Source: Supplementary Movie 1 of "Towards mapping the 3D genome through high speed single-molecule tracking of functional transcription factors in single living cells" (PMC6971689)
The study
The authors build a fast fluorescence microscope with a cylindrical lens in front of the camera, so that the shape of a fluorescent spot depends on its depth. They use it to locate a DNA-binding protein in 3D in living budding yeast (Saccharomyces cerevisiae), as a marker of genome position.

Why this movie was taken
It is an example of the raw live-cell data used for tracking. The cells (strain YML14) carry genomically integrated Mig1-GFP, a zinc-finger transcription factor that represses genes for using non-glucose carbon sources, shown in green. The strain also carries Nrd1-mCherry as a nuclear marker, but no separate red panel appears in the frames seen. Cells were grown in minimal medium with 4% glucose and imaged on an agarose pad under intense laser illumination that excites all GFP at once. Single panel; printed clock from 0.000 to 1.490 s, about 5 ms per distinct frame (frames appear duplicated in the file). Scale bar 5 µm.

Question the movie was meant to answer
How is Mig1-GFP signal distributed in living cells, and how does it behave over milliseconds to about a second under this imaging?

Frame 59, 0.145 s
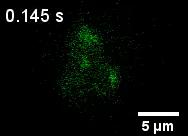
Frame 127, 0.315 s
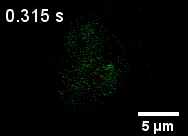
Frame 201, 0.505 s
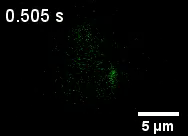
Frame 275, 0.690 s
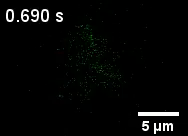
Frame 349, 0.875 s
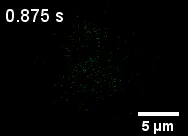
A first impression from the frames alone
The brightest focus switches on in one exposure after more than 90% of the signal has gone. Seen: at 0.505 and 0.510 s a focus far stronger than its neighbours stands above a nearly dark cell, about three times as strong as earlier foci. Inference: if all GFPs bleach independently under the same light, a cluster should by then keep few emitters, so a late, strong, abrupt focus needs explaining. Options are a cluster arriving from outside the illuminated or focal volume, several GFPs returning from dark states, a protected subpopulation, or one molecule that happens to be well in focus. This bears on whether late foci can be read as single molecules or used for stoichiometry.

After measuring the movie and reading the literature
Late bright spot is real but not record-breaking
In one of three yeast cells, a spot of a fluorescent gene-repressor protein flares for about 20 thousandths of a second after most of the glow has faded, but it is at most slightly brighter than earlier spots in the same place, and a surviving clump drifting through focus is enough to explain it.

One movie, three cells and one event: in the lower-right cell a focus flares late. No other movie, raw count, single-GFP standard, dark-gap control or nuclear channel is available, so its cause cannot be tested.

The flare is real. It lasts four exposures, 0.505-0.520 s by the printed clock, each stored twice. Signal runs 989, 3055, 5130, 4223, 2352, 1302 from 0.500 to 0.525 s. Noise surrogates do not produce the peak and the neighbouring cells do not brighten. About 7-9% of the cell's signal then remained, although black clipping exaggerates the loss.

The description needs narrowing. Against its surroundings the flare stands out: it is the largest excess in this cell over the running median, 3.6 times that median, and ranks first in summed light over three or four exposures once the local mean is subtracted. In ordinary background-corrected signal it is never first: ranks 2-6 across three apertures and four durations. A focus at 0.235 s matched it at the same pixel, and four earlier compact foci exceed it and pass noise tests. Its lead over earlier foci, where there is one, is 1.27-fold at most in single exposures, not three. Some early wide-aperture signal is broad hump rather than foci, which weakens those comparisons. Nor is it a one-exposure switch.

Mig1 is known to form clusters averaging 19 molecules per nuclear focus in high glucose. If the brightest terminal blips are single GFPs, the flare holds about three to four. At 8.4-9.3% survival, seven 19-molecule clusters leave one with three or more emitters 81-88% of the time; smaller clusters do so 16-61% of the time. If the flare held six or more emitters, survival alone would rarely suffice (at most 4.4%). Its shape turns from tall to wide (sx/sy 0.74 to 1.33, non-overlapping bootstrap intervals), as the paper's lens does for objects crossing focus. A surviving cluster moving through focus is therefore my preferred inference, about 60%. GFP returning from dark states is established, fits the biphasic decay, and remains the main rival.

The source paper's figures and supplements do not show this event; its Methods say foci are tracked through bleaching to single molecules. The earlier study shows single-GFP steps beyond 0.5 s. What remains is a small caution, from one event, that a late focus may hold more than one GFP.

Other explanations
1. GFPs returning from dark states, alone or with survivors (about 23% as main cause). For: biphasic decay; reversible GFP dark states are established; largest local excess. Against: several returning together needs coincidence; shape and position change suggest motion. Not separable here.
2. One very well-focused GFP (about 8%). For: no calibrated unit. Against: nothing after 0.75 s exceeds 1830, against 5130.
3. Cluster from outside the illuminated region (under 5%). Against: beam about 20 um wide and passing through the whole cell depth in Fig. 1.
4. Protected subpopulation (under 3%): no positive evidence.
5. Noise, flicker, compression or duplicated frames (under 2%): against, four distinct exposures, surrogates and steady neighbours.
6. Haze hid equally bright early foci: injected copies add 4980-5317 units in early frames, so haze does not hide them, but part of early wide-aperture S is the broad hump: only 11 of the first 50 exposures passed the compact rescaled surrogate test.

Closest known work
Nearest: PMC5602325 (opened, passages). Same: Mig1-GFP clusters in live yeast under the same kind of illumination, bleaching to single-GFP level; foci beyond 0.5 s shown with single-GFP steps; 40 ms bleaching constant. Differs: 2D; stoichiometry only from tracks within the first 70 frames. What is left as new: one uncalibrated late flare that may hold more than one GFP. PMC8343463 (opened, passages): same protein; foci become distinct as bleaching proceeds; final steps give the unit. PMC4169462 (opened, passages): reversible dark states and biphasic decay of GFP, in FRAP. PMC3144238 (not opened, search result): photoblinking in PALM counting.

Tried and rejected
My first draft said flatly that it is not the brightest focus. Hump removal and summing over 1-4 exposures showed this depends on the measure, so the claim is narrowed. The first survival estimate used 12%, which included the event; replaced with 8.4-9.3%. Early wide-aperture foci are partly nuclear-like hump: some only marginally pass surrogates (1451 vs 1496; 1659 vs 1554). Step counting was rejected: 8-bit, rescaled, clipped, compressed video. Index x 5 ms runs 5 ms behind the printed clock by the late event because exposures are missing from the file; printed labels are used.

